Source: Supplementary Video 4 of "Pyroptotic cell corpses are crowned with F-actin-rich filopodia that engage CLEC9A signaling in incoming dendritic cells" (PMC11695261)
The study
The authors image macrophages and other cells in which inflammasomes are activated, leading to pyroptosis, a lytic form of programmed cell death. They ask how the cell membrane and actin are organised during this process, and whether dead cells can signal to dendritic cells.

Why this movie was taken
It is part of the basic description of pyroptosis, here triggered through CASP11, which is activated by LPS in the cytosol. Primary mouse bone marrow-derived macrophages were primed with PAM3CSK4 (16 h), transfected with LPS using FuGENE HD and incubated for 1 h. Then 1 µM SiR-actin was added and cells were imaged live by fast Airyscan confocal for a further 1.5 h. Green: PLCδ-PH-GFP, which binds the lipid PIP2 and labels the plasma membrane; the authors use GFP loss as their readout of membrane rupture. Magenta: SiR-actin, used to label F-actin during cell permeabilisation. Single two-colour panel; the matching figure shows maximum projections of Z-stacks. Expression of the green probe may differ between cells. No clock or scale bar is visible in the frames supplied; the frame interval is not stated.

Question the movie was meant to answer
What happens to the plasma membrane and F-actin of macrophages after LPS is delivered into the cytosol, where in the cell, and in what order?

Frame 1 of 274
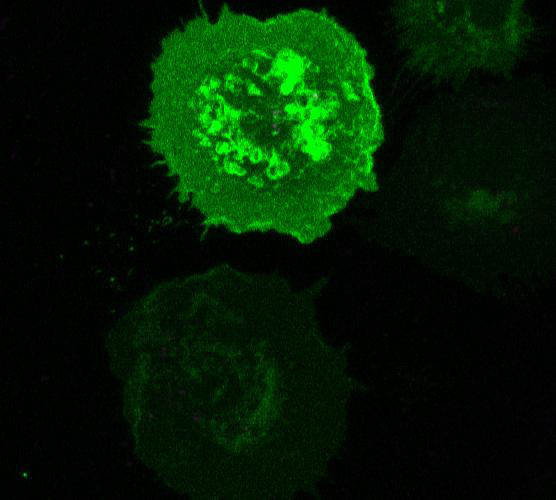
These bone marrow-derived macrophages still have intact, GFP-retaining membranes, about an hour after LPS was delivered to their cytosol. The brightest cell is widely spread, with a continuous margin carrying short spikes and ruffle-like folds, so its cortex still supports protrusions. PLCδ-PH-GFP binds PIP2 on the inner face of the plasma membrane, where this lipid also helps anchor cortical actin. The reporter fills the thin lamella and concentrates in rings and clumps around a darker central area, probably the nuclear region. These are probably macropinosomes or folded dorsal membrane, though aggregated probe is possible in so strongly expressing a cell. The dimmer neighbours are also spread, so their weak signal may simply reflect lower expression and does not show rupture.

From other work, cytosolic LPS activates CASP11, which cleaves gasdermin D; its N-terminal fragments form plasma membrane pores, and ion flux, swelling and NINJ1-dependent rupture can follow. SiR-actin marks only a few faint specks, yet the spikes and ruffles imply that F-actin is present. The dye probably has not entered or accumulated enough to report it, so a later rise could mean easier dye entry as much as new actin assembly. The movie can test whether that rise precedes GFP loss, and where each begins.

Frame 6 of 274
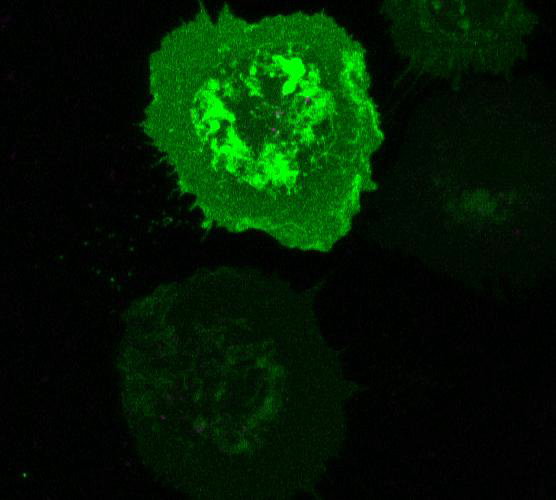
The brightest macrophage is still actively remodelling its membrane, so its cortex is working and its plasma membrane still retains PLCδ-PH-GFP. Its lamella pushes out step by step toward the dimmer cell below, while PIP2-rich folds build up just inside the neighbouring margin. This probably reflects actin-driven protrusion, with some of the edge folding back as ruffles.

Around the nuclear region, distinct rings give way to denser clumps and ragged folds within a few frames. Such rapid turnover makes static probe aggregates unlikely for most of this material and favours dorsal ruffles or macropinosomes that close, shrink or crowd together; one compact clump persists and could still be aggregate. The dimmer cell below also rearranges its folds and edge.

SiR-actin remains limited to a few specks in these moving cells, which supports poor dye entry or accumulation rather than absent F-actin. Nothing here yet signals pyroptosis: there is no swelling, ballooning or GFP loss, although small gasdermin pores could escape detection.

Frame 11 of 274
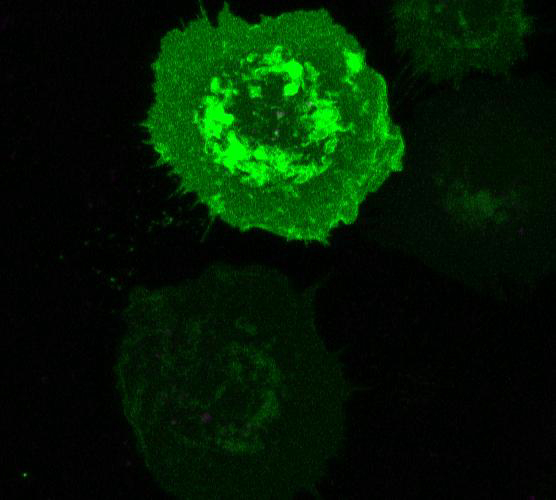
The brightest macrophage now redirects its protrusion, so it still coordinates its cortex rather than losing control of its membrane. The lobe that had advanced toward the dimmer cell below stalls and draws back slightly, while the margin facing the very faint neighbour pushes out, mostly in the second half of the interval. This new protrusion is broad and irregular, with PIP2-rich folds running along it. That fits an actin-driven ruffling lamella better than a smooth, pressure-driven pyroptotic bleb. On the opposite lower flank, thin spikes persist beside the slightly receding edge and are probably retraction fibres.

Farther up the advancing side, an elongated marginal fold shortens into a compact patch, probably by folding back or crowding. The membrane around the nuclear region keeps rearranging, although some large clumps hold their place, so aggregate remains possible there.

The dimmer cell below also reshapes its edge. All cells keep PLCδ-PH-GFP, and SiR-actin stays limited to specks, giving no sign of rupture.

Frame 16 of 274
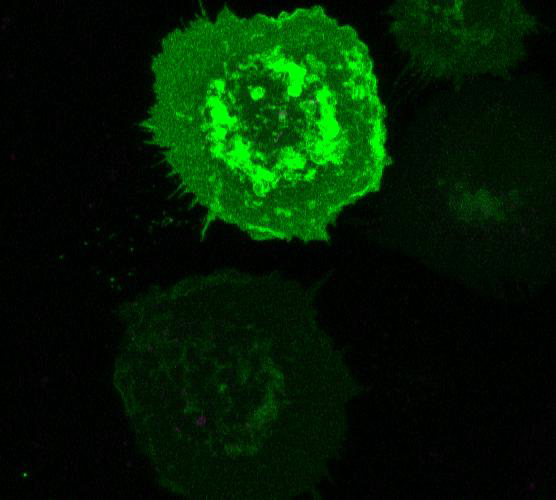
The brightest macrophage reverses its latest protrusion, so its lamella is cycling between advance and withdrawal rather than swelling. The tip facing the very faint neighbour holds for about two frames, then draws back and flattens while PLCδ-PH-GFP brightens along the edge. As the margin retreats, membrane probably piles up there in overlapping ruffles, so the brightening need not mean newly made PIP2. Contractile actomyosin or weakened adhesion could drive the withdrawal.

Nearby, the compact marginal patch opens into a cluster of small rings. This favours ruffles closing into macropinosomes and argues against a static aggregate at that site. The lower margin briefly pushes out a small lobe, which is followed by a bright fold, probably another ruffle turning back. Around the nuclear region, clumps keep breaking up and regrouping.

The dimmer cell below also keeps reshaping its margin. All cells retain the reporter, and SiR-actin remains in specks, so this local retraction is not evidence of pyroptotic collapse.

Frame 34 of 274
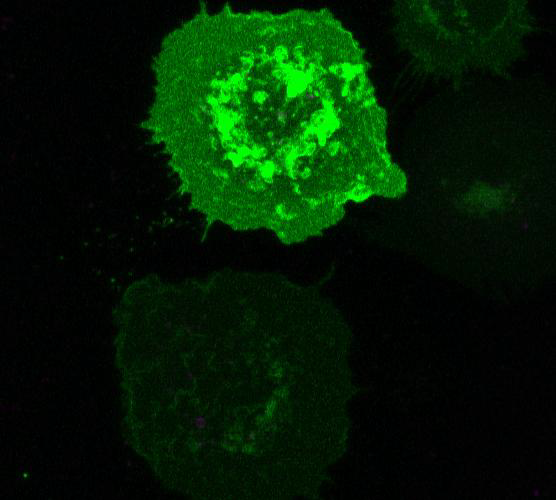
The brightest macrophage keeps its membrane cycling, then rapidly sends a new rounded lobe toward the very faint neighbour. That corner advances and draws back in small steps before the lobe emerges, mostly in the last three frames. Its smooth tip could suggest a pressure-driven bleb, but it is broad-based, continuous with the lamella and has a PIP2-rich fold at its lower base, so a local actin-driven protrusion seems more likely. Whether it withdraws or balloons will help decide.

Above the lobe, the piled-up marginal folds thin out, and the edge becomes straighter. The membrane was probably smoothed into the advancing lamella or taken in by ruffle closure. Around the nuclear region, the thick clumps split into smaller patches and rings, consistent with macropinosome turnover, while one compact body holds its place.

The dimmer cell below also reshapes its upper margin. PLCδ-PH-GFP is retained and SiR-actin remains in specks, so neither rupture nor clear dye entry is evident.

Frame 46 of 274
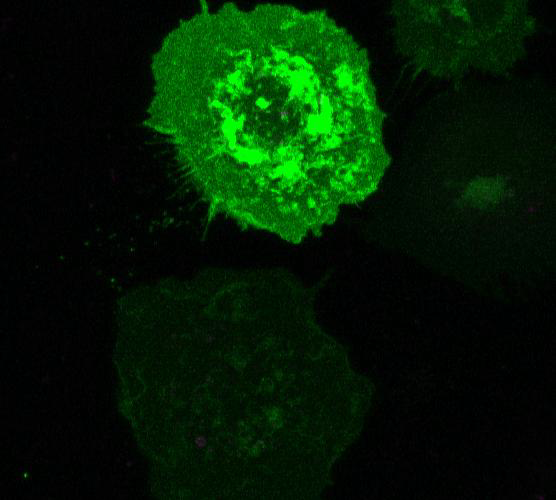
The brightest macrophage folds its new lobe back into the lamella, settling the earlier question: it was a ruffling protrusion, not a pyroptotic bleb. Within about four frames the tip develops PIP2-rich creases, shortens and collapses into a band of folds along the margin. That band then loosens and spreads inward as small patches and rings, probably ruffles moving rearward and some closing into macropinosomes. The folds around the nuclear region become more ragged and extend toward this side, while the compact body persists.

On the opposite lower flank, the edge draws back and leaves a fan of thin retraction fibres, so adhesions there still hold while the cell body withdraws.

The dimmer cell below abruptly pulls in its upper flank, mostly in the last few frames, while the margin just beside it advances. This paired movement suggests local changes in contraction and protrusion rather than general collapse. PLCδ-PH-GFP is retained and SiR-actin stays in specks, so rupture is still not evident.

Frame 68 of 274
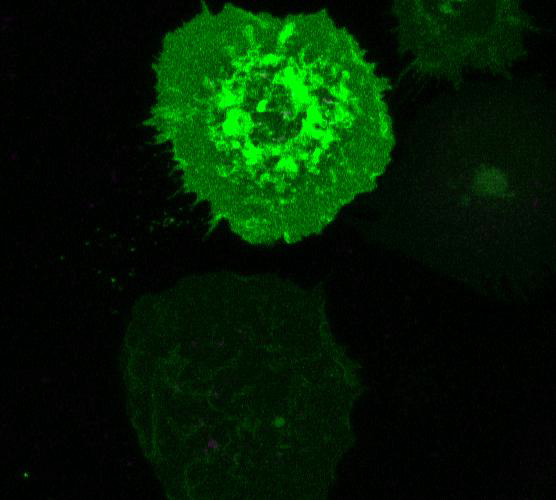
The brightest macrophage runs further rounds of protrusion and folding, while clearing much of the PIP2-rich material from its lamella toward the nuclear region. The margin facing the very faint neighbour pushes out, creases along its edge within a few frames and flattens. A second lobe then forms just above and merges into a rounder, spike-edged outline. The patches behind this margin become sparse as folds gather into a tighter central ring, consistent with ruffles and macropinosomes carried inward by rearward actin flow. The compact body beside the nuclear region elongates, so it is deformable, which weakens the case for a rigid aggregate.

The dimmer cell below refills its indented flank early on, so that withdrawal was reversible. Its opposite margin later pulls in, leaving long folds parallel to the edge. Inside, a cluster of small rings gives way to one compact spot, possibly through vesicle shrinkage or fusion.

The very faint neighbour's central signal becomes rounder, which alone does not indicate death. PLCδ-PH-GFP is retained and SiR-actin still outlines no cortex, so rupture is not evident.

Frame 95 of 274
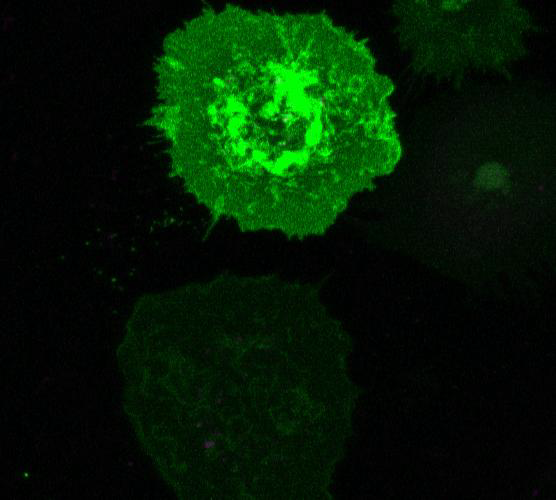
The brightest macrophage now concentrates its ruffling at one site, so its membrane activity is polarised rather than collapsing. The margin facing the very faint neighbour pushes out small lobes that crease, flatten and re-form, as a point and then a rounded tip, leaving a trail of PIP2-rich folds and small rings leading inward. Sustained local Rac and phosphoinositide signalling, which drives ruffling in other macrophages, could keep this site active. The lower margin raises one brief fold, then draws back slightly and stays quiet.

Around the nuclear region, the scattered clumps gather into a heavy mass on the upper side and an arc below. Fine strands run from the mass toward the upper margin, perhaps membrane folds or tubules.

The dimmer cell below loses its compact spot only in the last few frames, and small folds appear nearby. The spot could have fused, collapsed or left the focal plane.

The very faint neighbour starts to take up SiR-actin, seen as a weak haze around its cell centre and over its compact central body, both roughly doubling here. Its PLCδ-PH-GFP does not change, so slow dye uptake by a living cell is likelier than rupture. The other cells retain the reporter and carry SiR-actin only in specks.

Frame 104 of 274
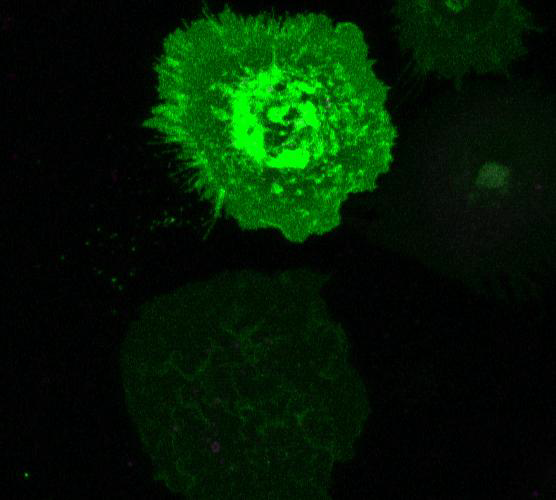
The brightest macrophage begins drawing in its margin along the whole flank facing away from the very faint neighbour, a broader change than the earlier local ruffling cycles, though it costs only about 4% of the cell's footprint. From about midway through the interval, spikes multiply along this side and the upper edge. Their tips stay roughly in place while the lamella between them recedes, so most are probably retraction fibres still held by adhesions. Rising actomyosin contraction or weakening adhesion could drive this. Calcium entry through gasdermin pores is possible, but ordinary retraction looks the same.

Around the nuclear region, the heavy upper mass breaks up while PIP2-rich folds pack into a dense crescent toward the retracting flank; small patches scatter on the opposite side. Ruffling there continues but weakens. A smooth lobe appears at the upper corner at the end, too new to call ruffle or bleb.

The dimmer cell below raises long wavy dorsal folds and widens one flank. All cells retain PLCδ-PH-GFP. SiR-actin stays in specks except for the central haze in the very faint neighbour, which keeps building slowly, so contraction begins without visible rupture.

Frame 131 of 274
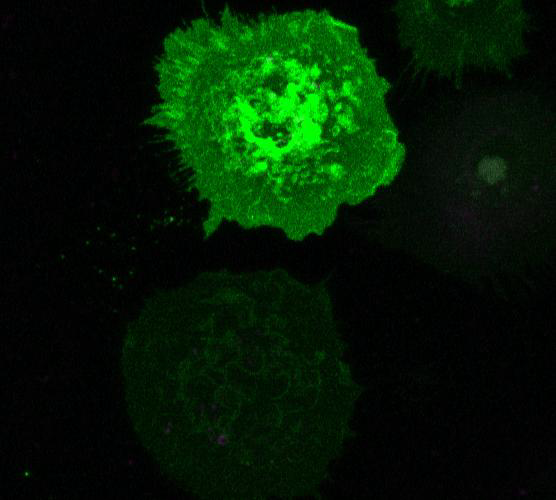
The brightest macrophage halts its broad retraction, so that contraction was not the start of collapse. The spiked flank holds its position, and late in the interval its lower corner re-spreads along an old retraction fibre. The smooth upper lobe becomes a PIP2-rich marginal fold, which makes it a ruffle rather than a bleb. Ruffling facing the very faint neighbour resumes, cycling from pointed tips to a broad folded lobe. Around the nuclear region, the dense crescent first closes into a ring, then breaks into clumps and small rings toward the ruffling side, probably incoming macropinosomes.

The very faint neighbour keeps accumulating SiR-actin without losing PLCδ-PH-GFP. Its haze grows steadily around the cell centre and over the compact central body, which rounds further but stays as bright in reporter as before. The gradual rise and the absence of any labelled cortex fit slow uptake by a living cell, with the dye held on a diffuse actin pool or internal membranes. Leakage through a few small pores is possible.

The dimmer cell below keeps rearranging its dorsal folds. It and the brightest cell retain PLCδ-PH-GFP, with SiR-actin only in specks.

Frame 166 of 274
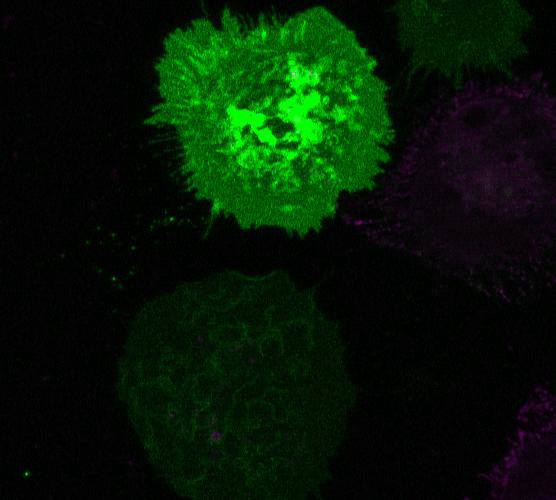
The very faint neighbour probably undergoes pyroptotic permeabilisation here, and its margin changes before its body does. Its central SiR-actin haze peaks about ten frames in and then fades, while PLCδ-PH-GFP thins from the outer lamella. A few frames later the first actin-labelled spots appear along the margin, with the compact central body and the inner reporter still present. Then, in a single frame step, the interior breaks into rounded lobes, which soon merge into a domed body inside the old edge, and the compact central body disperses. The reporter drains over roughly the next eight frames as SiR-actin rises along the edge and through the interior.

The label reveals an outline that was already spread and fringed, so the membrane probably became leaky over existing F-actin rather than triggering new assembly, though some remodelling is possible. The fading haze could be dye released from a labile pool as the cell began to fail.

A reporter-negative cell near the lower neighbour also gains SiR-actin at its fringed edge, slightly later, so death is asynchronous.

The brightest macrophage still cycles lobes and folds, then draws back to a spiky margin. It and the dimmer cell below retain PLCδ-PH-GFP, with no labelled cortex, despite sharing the dye. This supports membrane permeability as the main limit on strong staining.

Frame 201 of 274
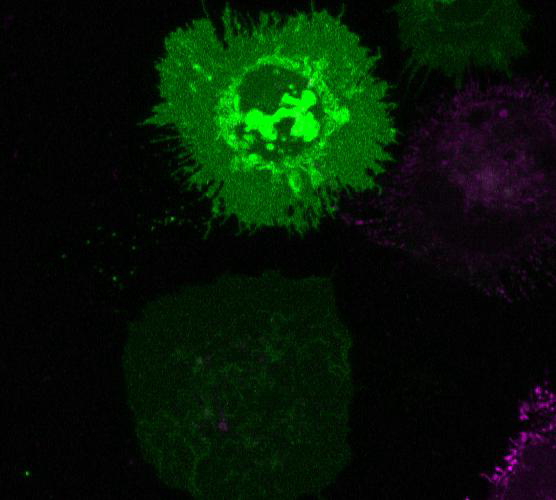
The brightest macrophage now stops ruffling and takes on a rounded central body within a thin, flat lamella, possibly an early stage of pyroptotic failure. Retraction first notches its margin between spikes that stay anchored. Folds then line up radially and clear toward the centre, leaving the lamella nearly smooth by the end. A smooth, dark domain, probably the nucleus, emerges midway as PIP2-rich clumps compact beside it and small vesicles round up. In other macrophages, ruffling stops when gasdermin D pores permeabilise the membrane (PMC5682879), so early pores could explain this; failing Rac-driven protrusion or continued contraction would look similar. Unlike the earlier broad retraction, ruffling has not resumed, but PLCδ-PH-GFP is retained and SiR-actin labels no cortex, so rupture has not occurred.

The green cell above it also develops a PIP2-rich arc around its centre, while the dimmer cell below loses most dorsal folds late on, hinting at similar changes.

In the two permeabilised cells, SiR-actin rises over fixed outlines. It levels off midway in the very faint one and keeps climbing in the lower one, most strongly as beads along its edge. Continued dye binding to persisting, adhered F-actin is likelier than fresh protrusion.

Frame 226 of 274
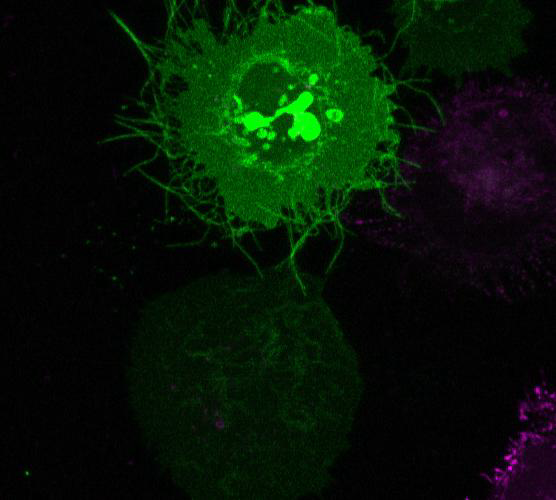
The brightest macrophage switches from broad ruffles to long, thin processes, probably filopodia, while its membrane still retains PLCδ-PH-GFP. Short spikes lengthen around most of its margin, clearly by midway. They reach well beyond the old edge, by up to about two-fifths of the cell's radius, and touch the cell below, then bend, cross and cluster. Outward-moving tips mean new extension here rather than retraction fibres, although a slightly receding lamella adds length at some bases. Actin assembly may be shifting from branched, Rac-driven networks to linear bundles; membrane tubulation is possible, because SiR-actin still labels no cortex.

Around the nuclear region, PIP2-rich folds thin out, most noticeably late on, and the thick clumps round into smooth, neck-linked bodies. Relaxing or fusing compartments would fit, with membrane or PIP2 perhaps lost from the folds.

The dimmer cell below pulls in its upper corner and rounds its outline, yet stays unstained. Both permeabilised cells have nearly stopped gaining SiR-actin and hold their fringed outlines. In this cell, then, the processes grow before any reporter is lost. The very faint cell showed no such outgrowth before it stained, but its weak reporter could have hidden thin processes.

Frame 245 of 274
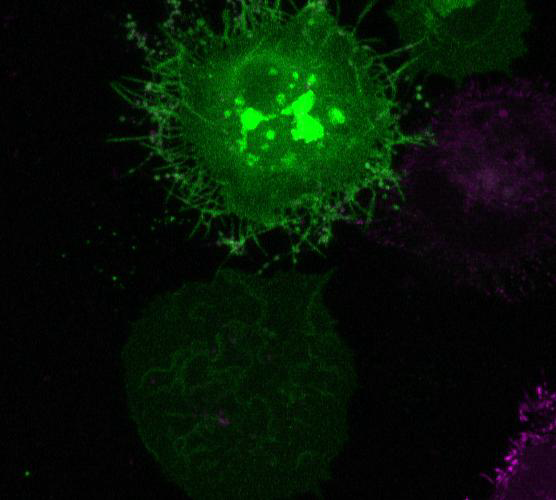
The brightest macrophage is probably becoming permeable while its membrane still holds PLCδ-PH-GFP. From about the middle of the interval, its long processes become beaded, and faint SiR-actin joins the reporter on the beads and branch points. Dye entry through gasdermin pores, exposing existing F-actin, would fit; labelling only of shed or resealed vesicles remains possible. The processes then shorten and tangle, leaving some beads apparently separated beyond the tips. Failing bundles or membrane vesiculation could produce this; in other cells, ESCRT-III sheds damaged membrane during repair.

The final step is abrupt: the sharp, flat lamella becomes diffuse and brighter centrally, while the smooth central bodies turn ragged and their neck breaks. This suggests the cell body is swelling or lifting, although a focus shift could contribute to the blur. Gross rupture has not occurred.

The green cell above gains a brighter central domain. The dimmer cell below regrows wavy dorsal folds, so its earlier smoothing did not commit it to death.

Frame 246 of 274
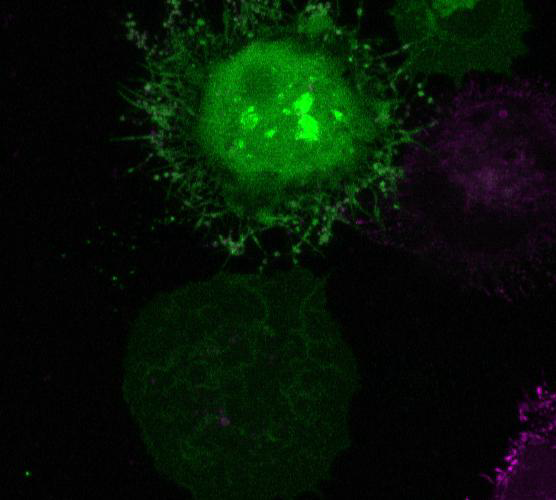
The brightest macrophage abruptly reorganises into a domed body in a single frame step, the clearest sign yet of pyroptotic failure. Its reporter-bright area contracts to roughly half the former footprint: PLCδ-PH-GFP brightens in a broad, diffuse centre and dims across the surrounding lamella. The processes remain largely in place and still sharp, as do the beaded edges of the permeabilised cells, so a focus shift alone is unlikely.

Water entry after gasdermin pore formation probably inflates the cell body and lifts its membrane, leaving adhered processes behind, although height is not seen and swelling is inferred. Alternatively, calcium-activated phospholipase C may hydrolyse PIP2 and free the probe into the cytosol. Freed probe would collect in the thick centre and leave the thin lamella dark, even if that lamella still lay on the substrate.

The PIP2-rich central bodies shrink and break apart, which fits either membrane being drawn into the expanding surface or PIP2 loss. A small rounded lobe beside the upper fringe may be a bleb.

SiR-actin remains faint on the beads and labels no cortex. The cell still holds over nine-tenths of the reporter it had one frame earlier, so this reorganisation precedes most of the leakage.

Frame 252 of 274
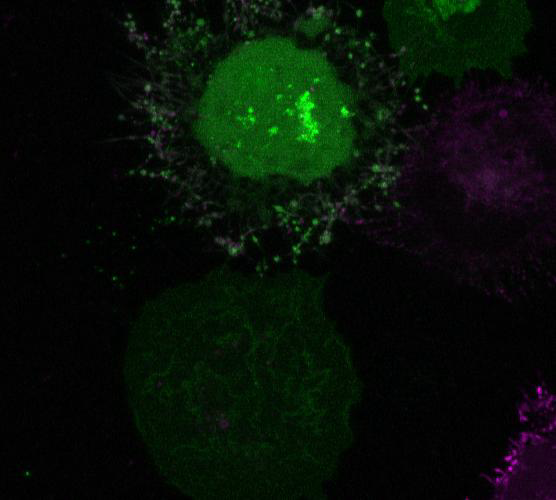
The brightest macrophage is probably losing PIP2 from its plasma membrane and leaking PLCδ-PH-GFP steadily, without bursting. Its domed body widens slightly, and its blurred edge sharpens into a scalloped outline with no reporter-rich rim. The dark domain inside, probably the nucleus, fills in within about two frames and then becomes brighter than the rest of the body. Probe simply thickened on a swollen membrane, or a nucleus hidden by lifting, would not do this, so the reporter has probably become soluble and entered the nucleus. Calcium-activated phospholipase C could have hydrolysed the PIP2.

The body dims by about a third while its unruptured neighbours do not, so escape through pores or small lesions is likelier than bleaching. The central bodies break into granules that keep their reporter, so some internal PIP2 or trapped probe persists.

The processes lose reporter as SiR-actin becomes clearer along them, so their F-actin survives on the substrate while the body labels no cortex. The dimmer cell below still remodels its dorsal folds.

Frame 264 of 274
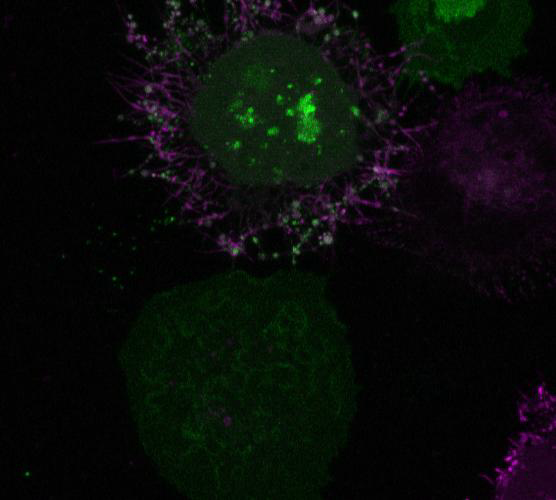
The brightest macrophage now empties its soluble PLCδ-PH-GFP through a membrane that leaks but holds its form. The body dims steeply over the first half and then more slowly, as expected for diffusion through persistent openings. It does not burst; its flanks creep outward and its scalloped outline rounds slightly, which fits slow continued swelling. The probable nucleus drains too but stays brighter than the cytoplasm, so probe lingers there. Gasdermin D pores, 15 to 21.5 nm across in other work (PMC12547243), may be wide enough for this small probe, so its loss does not show whether NINJ1-dependent lesions have formed. The granules stay bright above the fading body, so they hold probe on internal PIP2, inside sealed compartments or as aggregate.

As the reporter drains, SiR-actin climbs along the anchored processes, revealing straight and crossing fibres that reach the green cell above. Their positions match the earlier fringe, favouring dye binding to surviving bundles over new growth. The body gains only a weak haze and no clear cortex, so its cortical actin has probably been dismantled or lies out of focus. In this cell, faint labelling of the processes came first, then the body domed, and reporter loss and strong actin labelling now proceed together.

The dimmer cell below still moves its folds and keeps its reporter.

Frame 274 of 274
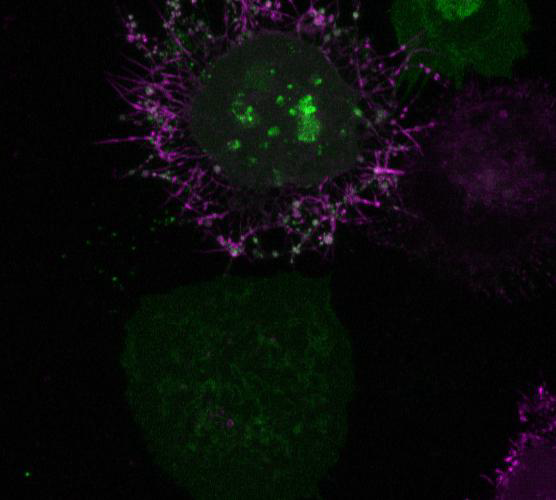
The brightest macrophage is nearing the end of its reporter leak, leaving a domed, permeable corpse held within an F-actin-rich fringe. PLCδ-PH-GFP in the body falls slowly to a faint grey haze, with no abrupt step, while the outline barely moves. The large granules persist, though some fine ones fade, so the retained probe is bound or enclosed rather than freely soluble. The probable nucleus also remains a little brighter than the cytoplasm.

SiR-actin keeps rising along processes that hardly change position, which further supports dye binding to surviving bundles. The body shows a weak haze and perhaps a thin trace at its edge, far below the fringe, so cortical actin is probably sparse or out of focus.

The green cell above draws back its lower flank, leaving thin reporter-positive strands, probably retraction fibres. The dimmer cell below breaks its long folds into finer ones and keeps its reporter. Both are still unruptured, so the movie ends with death asynchronous. In the brightest cell, faint actin labelling preceded the doming of the body, after which reporter loss and strong labelling ran together.

